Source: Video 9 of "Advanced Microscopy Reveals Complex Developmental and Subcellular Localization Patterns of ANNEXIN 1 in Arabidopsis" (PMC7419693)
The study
The authors made Arabidopsis thaliana plants (Col-0) carrying proANN1::ANN1:GFP, that is, ANN1 fused to GFP and driven by its own promoter. They used several kinds of live microscopy to map where the protein is found in organs, tissues and cells of young seedlings.

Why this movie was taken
It belongs to the part on cell division. It is a light-sheet time-lapse of epidermal cells in the meristem of a developing root tip, in a living, untreated seedling growing in medium in the microscope chamber. There is one panel and one channel: green is ANN1-GFP, brighter where there is more of it. There is no separate marker for nuclei, membranes or microtubules. The frames shown carry no clock or scale bar, and the frame interval of this movie is not stated (the general light-sheet protocol gives 5 min, but related stills are closer together). Identified from file number and caption.

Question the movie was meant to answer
Where in the cell is ANN1-GFP, and does its distribution change while root epidermal cells divide?

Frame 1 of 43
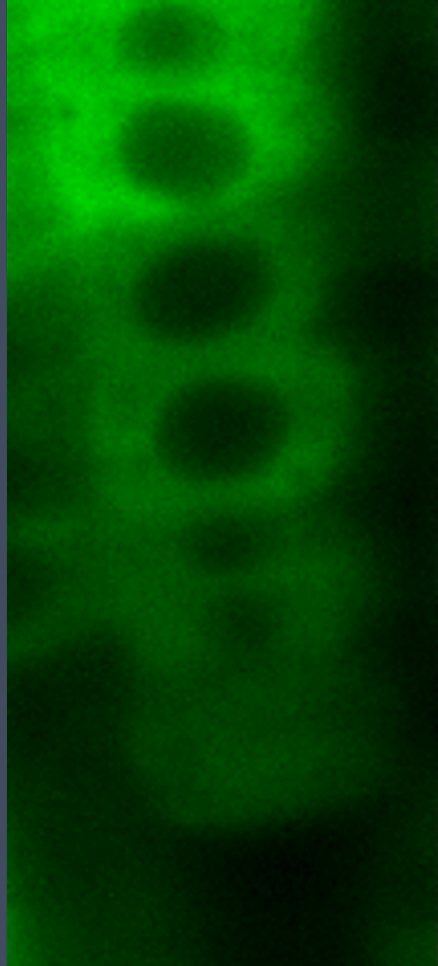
These are meristematic epidermal cells of the root tip, small and rich in cytoplasm, stacked in a file that lengthens as cells divide across the root axis. Annexin 1 is a soluble protein known from other work to bind acidic phospholipids when calcium rises, so it could stay in the cytosol or move to membranes. During plant mitosis the nuclear envelope breaks down, a spindle separates the chromosomes, and a phragmoplast guides vesicles that fuse into the cell plate. The movie asks whether ANN1-GFP follows any of these structures or simply fills the space available to it.

At the start, ANN1-GFP fills the cytoplasm and is largely kept out of the large oval nuclei, so the envelopes of those cells are probably intact and the cells in interphase or early prophase. The fusion, about 60 kDa, should pass nuclear pores slowly. Two neighbouring cells carry much more ANN1-GFP than those below, suggesting that expression differs between cells; their nuclei look less dark, through either some nuclear protein or out-of-focus light. Farther along the file, two small, faint, closely paired dark areas could be daughter nuclei re-forming after a recent division, or nuclei only grazed by the optical section. No cell plate or spindle is clearly outlined yet.

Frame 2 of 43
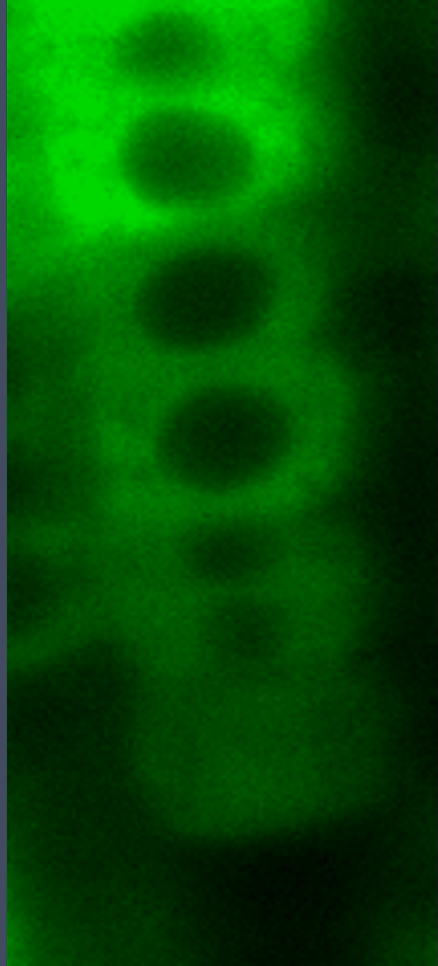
The cells have not visibly moved on in the cycle. ANN1-GFP still fills the cytoplasm and is still kept out of the same large oval nuclei, whose outlines stay smooth, so their envelopes probably remain intact. If an envelope had broken down, soluble ANN1-GFP should have flooded that space, and none of the nuclei has filled in.

The whole file shifts together by a small fraction of a cell length, as expected from root growth or drift rather than nuclear migration. ANN1-GFP looks somewhat brighter in the cytoplasm, most obviously in the two strongly expressing cells, but the nuclei and fainter cells brighten a little too, so a slight change of focal plane is more likely than new protein or recruitment to a membrane. The two small, paired dark areas persist at the same spacing, which makes them real ANN1-poor compartments, but does not yet settle whether they are young daughter nuclei.

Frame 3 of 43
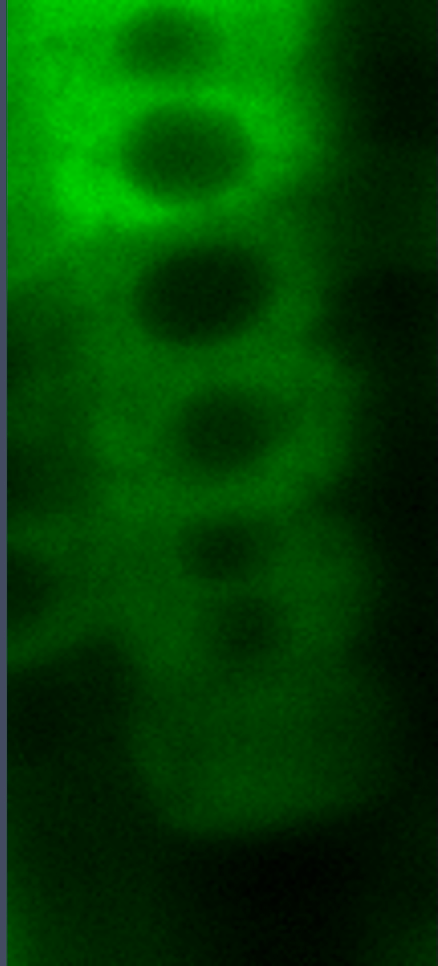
The second large nucleus below the strongly expressing pair, the one just above the two small paired dark areas, has probably lost its envelope, so this cell is entering mitosis. Its broad, smooth-edged ANN1-poor oval has lost roughly a third of its area within one frame, and its rim has become blurred as ANN1-GFP occupies the former nuclear edge. Soluble protein would enter this way once the envelope opens, while the remaining dark core could be condensed chromosomes and the forming spindle, packed tightly enough to exclude much of the fusion. A focus shift alone is less likely, because the nuclei above it keep their size and sharp outlines, but only the next frames can confirm it.

It need not be the first cell to divide: the lowest cell in the file shows no ANN1-poor nucleus at all, so it may already be in mitosis, unless its nucleus lies outside the optical section. ANN1-GFP shows no distinct spindle or membrane enrichment yet. The strongly expressing cells have dimmed again, which supports reading their earlier brightening as an imaging fluctuation. The small paired areas keep their spacing, but the lower one has become darker relative to its cytoplasm, more than the intact nuclei have, as expected if a young nucleus is still clearing ANN1-GFP.

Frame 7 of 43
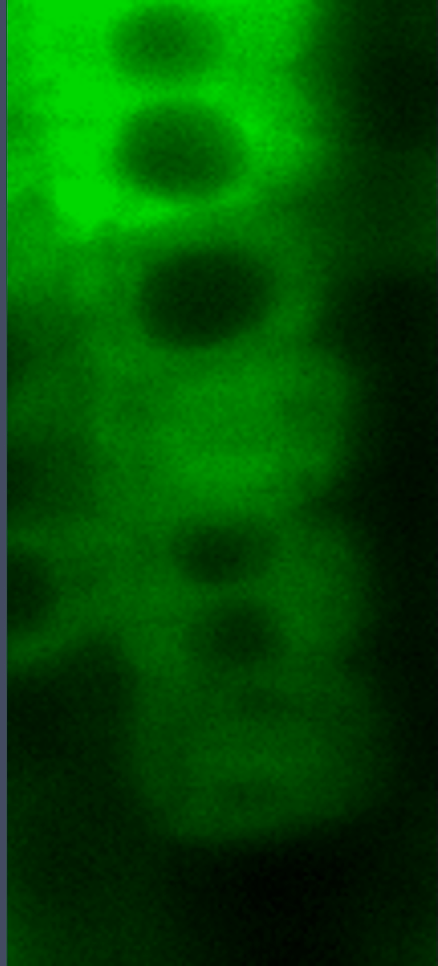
The dividing cell has now opened its nucleus fully, which confirms envelope breakdown. ANN1-GFP closed in from the rim until only a faint core remained, then filled that too, so soluble protein now reaches nearly all the former nuclear space. The middle of this cell is now about 30% brighter than its periphery, in two broad zones, the lower one stronger, with a slightly dimmer strip between them. This could be the first sign of spindle halves on either side of gathering chromosomes. ANN1-GFP may be concentrating around the spindle, or larger organelles may be excluded there.

The lowest cell, which had no visible nucleus at frame 3, has separated its chromosomes. Two faint ANN1-poor strips appeared across it at frames 5–6 with a brighter zone between them, and they remain about the same distance apart at frame 7. This is probably anaphase giving way to telophase, with a phragmoplast starting to form in the bright zone, so this cell was already in mitosis while its neighbour's nucleus was still opening.

The small paired areas have enlarged and sharpened, supporting young daughter nuclei that are expanding as their envelopes exclude ANN1-GFP.

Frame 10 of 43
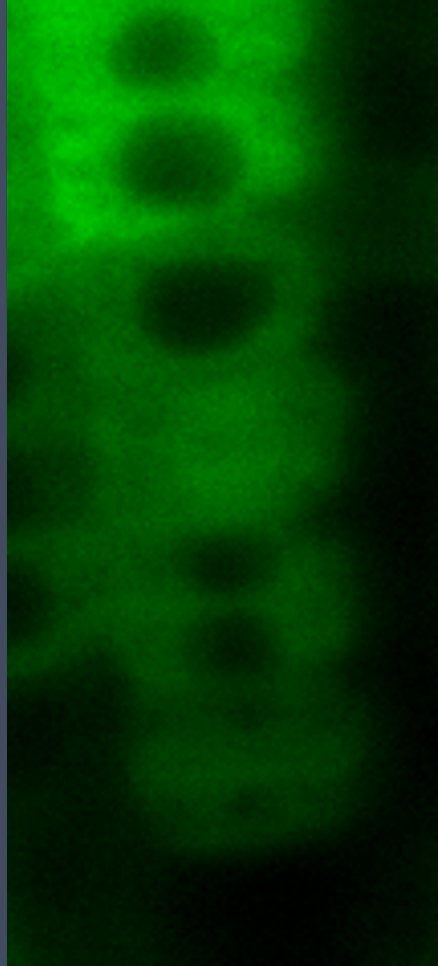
The two mitotic cells are moving through different stages. In the lowest cell, the two faint ANN1-poor areas persist, the lower one now slightly more compact and distinct, while the ANN1-GFP zone between them has spread sideways since frame 7 and reaches across almost the whole cell width. This fits chromosome sets re-forming nuclei on either side of a phragmoplast that has grown outward, but cytoplasm simply filling the space between them could contribute, and no cell plate is resolved.

The cell above, which lost its envelope earlier, is probably in metaphase. ANN1-GFP stays about 30% brighter in its broad centre than at its periphery, and a strip across the middle, about 8% dimmer than the zones on either side, persists through frames 8–10. That is where aligned chromosomes would lie between spindle halves, and its persistence makes noise or flicker a poor explanation. Organelle exclusion from the spindle could still produce the brighter zones. The chromosomes have not visibly separated.

The older daughter nuclei and the large interphase nuclei still exclude ANN1-GFP. The strongly expressing cells dim along with much of the file, so an imaging change is likelier than protein loss.

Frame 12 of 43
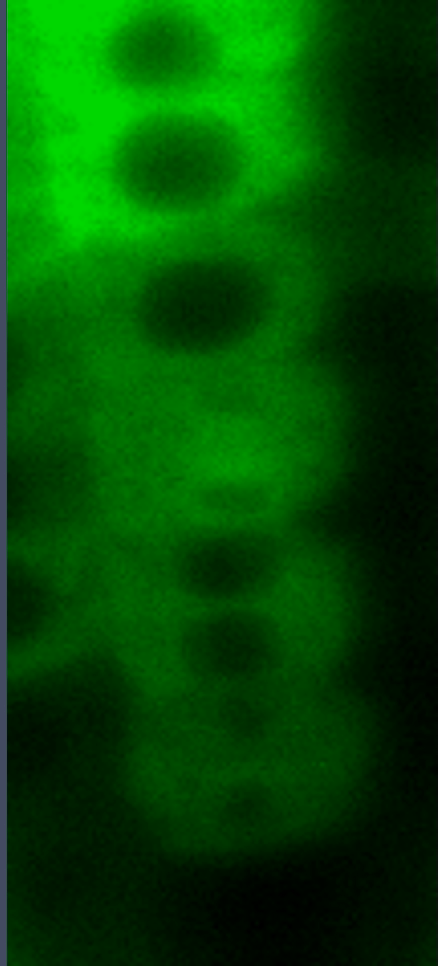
The cell that opened its nucleus earlier has now separated its chromosomes, passing through anaphase into probable early telophase. At frame 11 the broad central enrichment had narrowed, with faint ANN1-poor strips already flanking it about three-quarters as far apart as now. By frame 12, two flat strips lie across the root axis, the lower one clear and the upper one fainter, with a brighter ANN1-GFP zone between them. Separation therefore took only about two frames, far less than the preceding spindle stage. The strips are probably compact chromosome sets, perhaps beginning to regain envelopes. The zone between them is where the spindle midzone becomes a phragmoplast, so ANN1-GFP may be enriched there. Cytoplasm free of large organelles could look similar, and no cell plate is resolved.

In the lowest cell, the upper ANN1-poor area is now as distinct as its partner, strengthening the case for daughter nuclei re-forming. The band between them is less distinct, as expected if its phragmoplast is moving outward or disassembling, though this is subtle. The whole file brightens at once, so the brighter interphase cells are probably an imaging fluctuation.

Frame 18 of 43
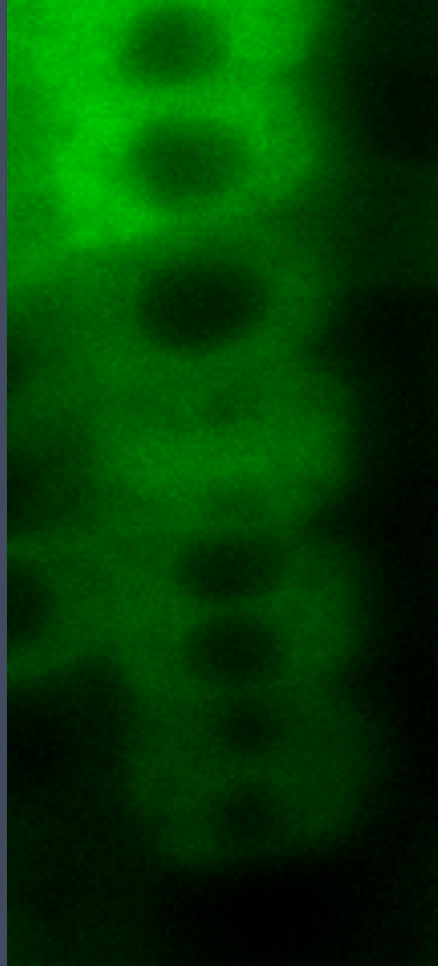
The more recently divided cell is now probably in cytokinesis. Its ANN1-GFP-rich zone was concentrated between the separated chromosome sets, then spread sideways over several frames into a flatter band reaching almost both side walls. A phragmoplast expanding outward as it builds the cell plate would produce this progression. The band stands out even as much of the file dims, which favours real enrichment there, but organelle-poor cytoplasm could still contribute and no plate is resolved.

The two ANN1-poor areas beside the band are no farther apart than at frame 12, if anything slightly closer, so chromosome separation was probably complete by then. The upper one has changed from a flat strip to a small, rounder spot, perhaps a nucleus re-forming; the lower one is blurred, possibly by focus.

In the lowest cell, both daughter nuclei exclude ANN1-GFP more clearly and have enlarged slightly, while no distinct band remains between them, supporting a later stage after phragmoplast disassembly. The large interphase nuclei stay intact.

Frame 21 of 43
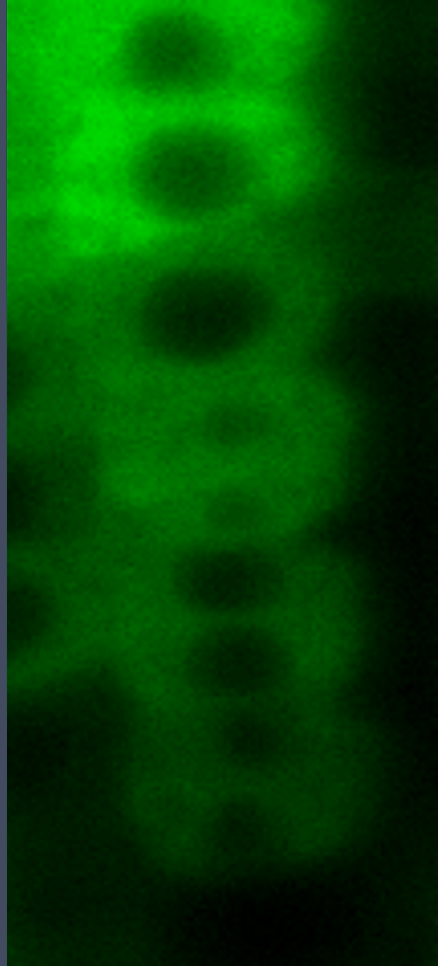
The recently divided cell is now rebuilding two nuclei while its cytokinetic band breaks down from the middle. The ANN1-poor areas on either side, a small spot and a blur at frame 18, have become a matched pair of wider, faint ovals. This supports envelopes re-forming around decondensing chromosomes, with soluble ANN1-GFP being kept out or exported again. They remain smaller and less dark than the older daughter nuclei, as expected of younger ones.

The ANN1-GFP band between them still spanned most of the cell at frame 20, but is now weak in the centre and brightest near the side wall facing the neighbouring file. This lean has built up over frames 19–21 as the bright end moved closer to that wall, so it is not a single uneven frame. In Arabidopsis root meristems, the cell plate does not attach all around at once, and the phragmoplast persists where it is still unattached (PMC10355833). ANN1-GFP probably follows that remnant here, reaching the neighbouring-file side last. Focus could still contribute, and no plate is resolved.

The lowest cell's daughter nuclei have not clearly grown further, and the large interphase nuclei stay intact.

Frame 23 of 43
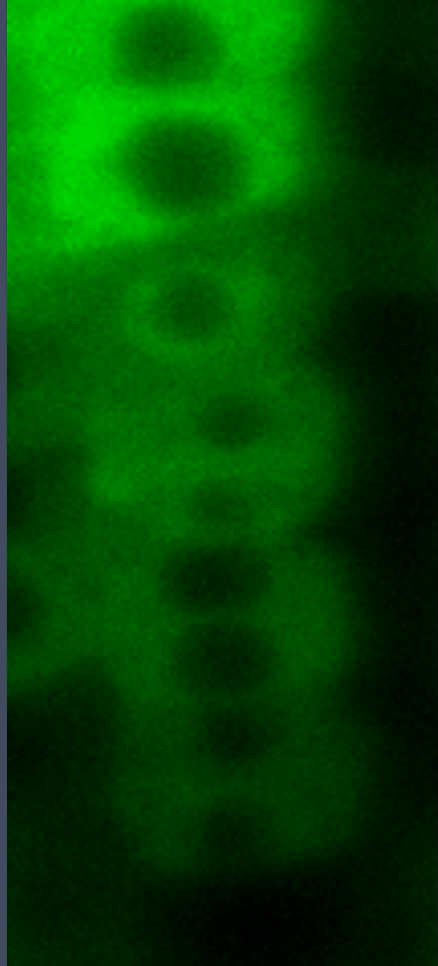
A second large cell, directly below the strongly expressing pair, has just entered mitosis. Its nucleus was still a broad, dark oval one frame ago. ANN1-GFP has since moved in from the edge, leaving a smaller, less dark core. The abruptness fits envelope breakdown, as in the earlier cell, and the neighbouring nuclei stay large and sharp, so focus alone is unlikely. The core is probably condensed chromosomes and nucleoplasm not yet mixed with cytosol. ANN1-GFP in the surrounding ring is brighter than in the cytoplasm beyond, so it may be more than simple filling: the protein could be gathering around the early spindle or nuclear membrane remnants, or organelles may be excluded there.

In the cell that divided earlier, both daughter nuclei now exclude ANN1-GFP more clearly, supporting sealed envelopes and resumed nuclear transport. The bright patch at the side wall facing the neighbouring file has persisted, which strengthens a lopsided late phragmoplast over flicker, though a weak band still joins it across the cell.

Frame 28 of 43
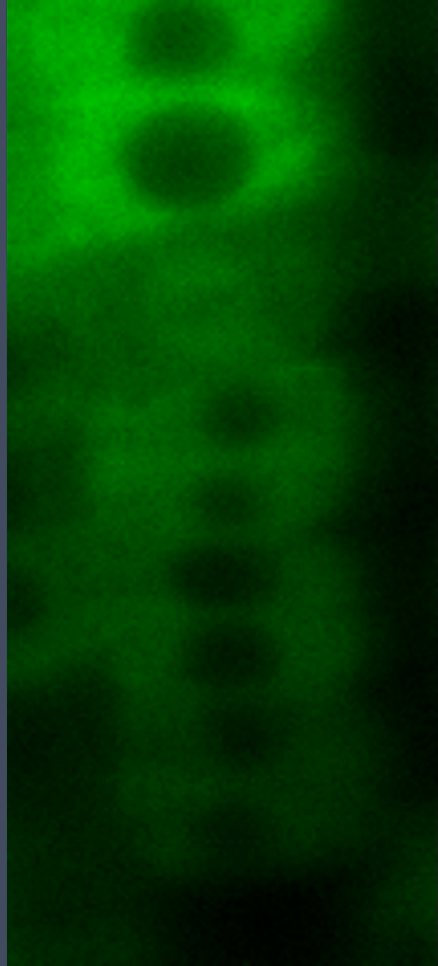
The second cell to enter mitosis has completed nuclear breakdown and has probably built a metaphase spindle. Its remaining core faded and filled with ANN1-GFP within about two frames, and the bright surrounding ring dispersed with it. ANN1-GFP then settled into two broad, faint zones toward the cell's two ends, with a slightly dimmer strip between them across the root axis. That is where aligned chromosomes would lie between spindle halves, and the pattern persists over the last frames, which supports the similar tentative strip seen in the earlier cell. ANN1-GFP may associate with the spindle, but organelle exclusion could produce the same zones. The chromosomes have not visibly separated.

In the cell that divided before it, ANN1-GFP at the side wall has faded into a diffuse patch, consistent with the last phragmoplast disassembling. Both daughter nuclei stay clearly ANN1-poor, the lower one becoming rounder. The strongly expressing cells keep intact nuclei; the lower nucleus looks slightly larger, which could be growth before mitosis or a focus change.

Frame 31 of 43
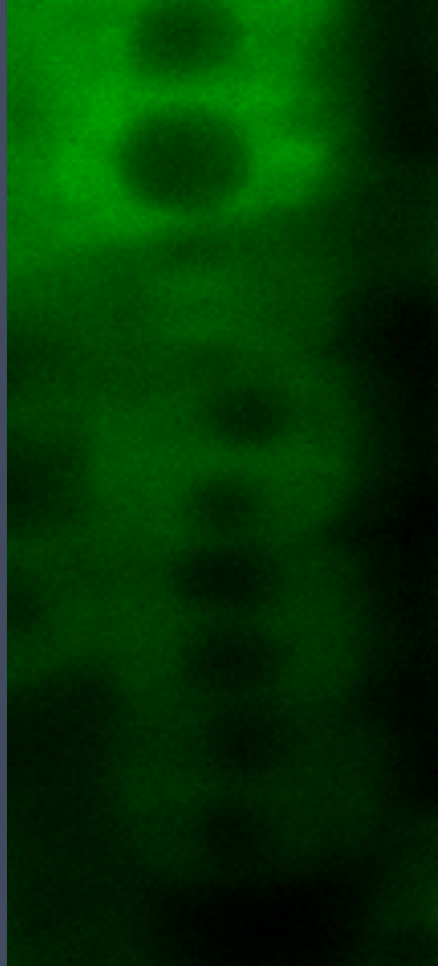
The second cell to enter mitosis has probably separated its chromosomes and reached late anaphase or early telophase. Its two faint ANN1-GFP zones with a dimmer strip between them blurred at frame 29. By frame 31, a brighter central zone lies between two ANN1-poor strips, one just below the boundary with the strongly expressing pair, the other near the cell's lower end. The upper strip is only hinted at in frame 30, so separation was quick compared with the preceding spindle stage, as in the earlier cell. ANN1-GFP again occupies the spindle midzone, where a phragmoplast would assemble, though a weak dip within this zone and the general dimming leave the exact stage uncertain. Organelle-poor cytoplasm could also contribute.

In the cell that divided before it, the upper daughter nucleus has become wider and better defined, supporting continued nuclear expansion. The strongly expressing cells keep smooth, intact nuclei; the lower one has not clearly grown further, so mitotic entry is not evident.

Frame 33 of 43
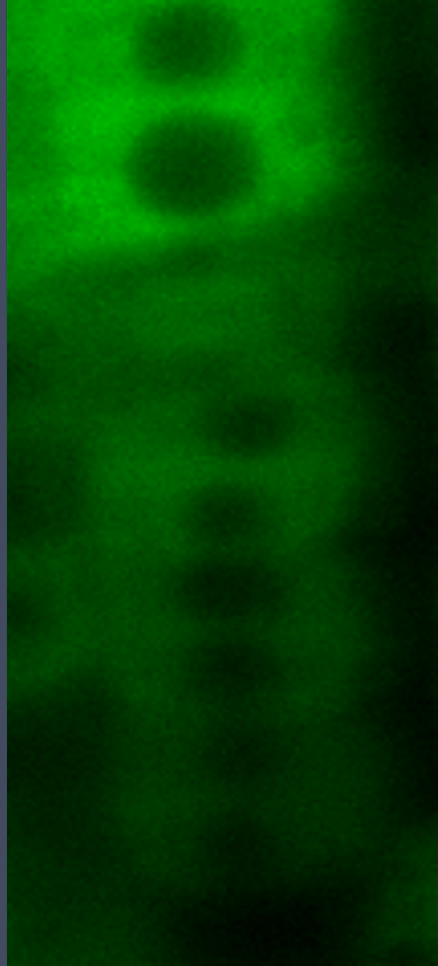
The second cell to divide is probably moving from late anaphase into early cytokinesis. Its central ANN1-GFP zone has widened sideways into a broad block, while the ANN1-poor strips on either side stay about the same distance apart. Chromosome separation is therefore probably nearly complete, and the spindle midzone may be becoming a young phragmoplast that has started to expand toward the side walls. The weak dip across the middle of this zone is still there, about 5% below the signal on either side, and has now lasted through frames 31–33. It lies where vesicles would begin to fuse into the cell plate and might displace cytoplasm, but it is too faint to call a plate. The earlier cell followed the same order of widening, which makes recruitment to, or retention in, this region more plausible. The whole file brightens at once, however, so only the change in the zone's shape counts as evidence, and organelle-poor cytoplasm could still contribute.

The upper strip was clearest at frame 32 as a small, flat spot, probably compact chromosomes, while the lower one remains diffuse. The older daughter nuclei have not clearly changed, and the strongly expressing cells keep smooth, ANN1-poor nuclei, so neither shows envelope breakdown.

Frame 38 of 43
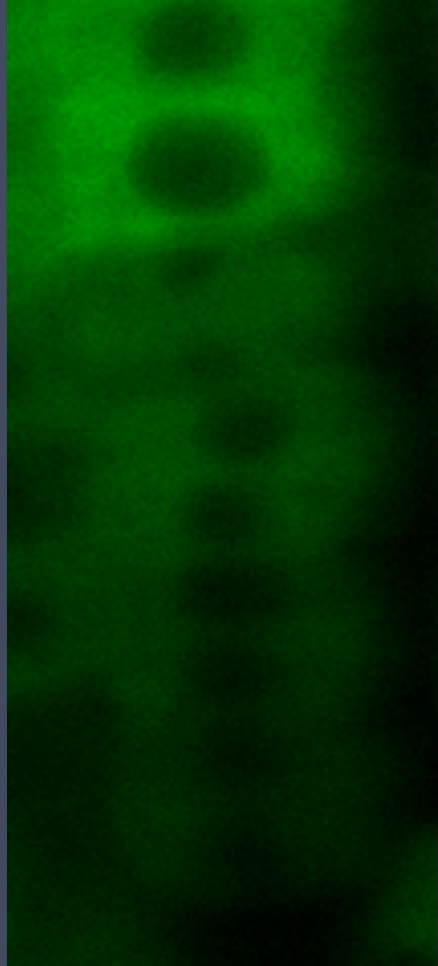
The second cell to divide is probably rebuilding its daughter nuclei while its phragmoplast finishes expanding. The upper ANN1-poor strip, still vague at frame 35, has condensed into a distinct small oval just below the strongly expressing pair, and by frame 38 a fainter matching spot lies near the cell's lower end. They darken relative to their surroundings without moving farther apart, which fits envelopes closing around chromosomes and soluble ANN1-GFP being excluded again.

Between them, the ANN1-GFP block lost its midline dip and spread toward both side walls by about frame 36. At frame 37 it was brighter near the two sides than in the middle, more so toward the neighbouring file, then softened into near-uniform cytoplasm. A phragmoplast that disassembles centrally as its edge nears the walls would do this, as in the first cell, though the re-forming nuclei darken the middle, whole-file dimming exaggerates the loss, and no cell plate is resolved.

In that first cell, the band has faded from the cytoplasm beside the daughter nuclei, leaving a strip of ANN1-GFP between them that may simply be cytoplasm beside the new wall, consistent with cytokinesis ending. The strongly expressing cells keep intact nuclei and show no mitotic entry.

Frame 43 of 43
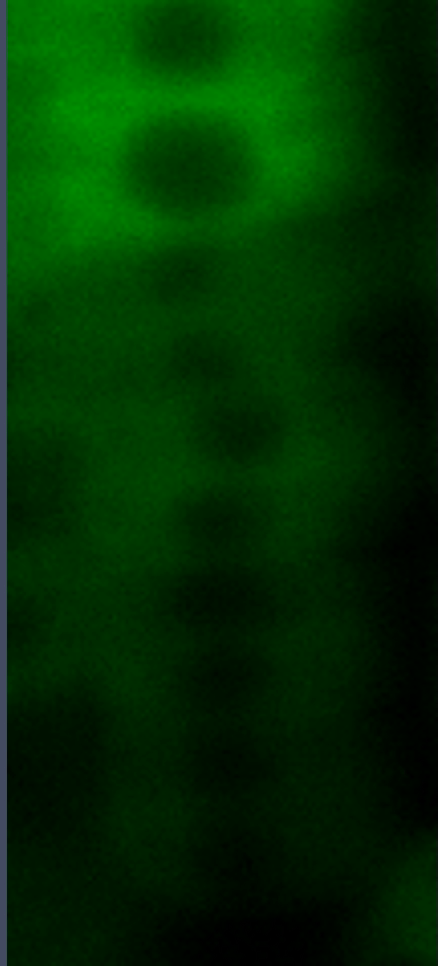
The second cell to divide is now finishing mitosis with two re-formed daughter nuclei. The upper ANN1-poor spot, just below the strongly expressing pair, has become broader and rounder. Its partner, faint at frame 38, has sharpened into a small oval by frames 42–43 without moving farther away. This fits closed envelopes, with ANN1-GFP kept out as the chromosomes decondense. No distinct ANN1-GFP band remains between them, so the phragmoplast has probably disassembled, though no new cell plate is resolved.

The first cell's daughter nuclei stay ANN1-poor, and the strip of ANN1-GFP still crosses between them; its persistence long after cytokinesis favours ordinary cytoplasm beside the new wall over a lasting phragmoplast. The strongly expressing nuclei soften together in the last frame, suggesting focus rather than mitotic entry.

Across two divisions, ANN1-GFP repeatedly entered the opened nucleus, occupied the spindle and phragmoplast regions, then returned to a cytoplasmic, nucleus-poor pattern. Without a microtubule marker or an inert GFP control, binding cannot be separated from organelle exclusion.

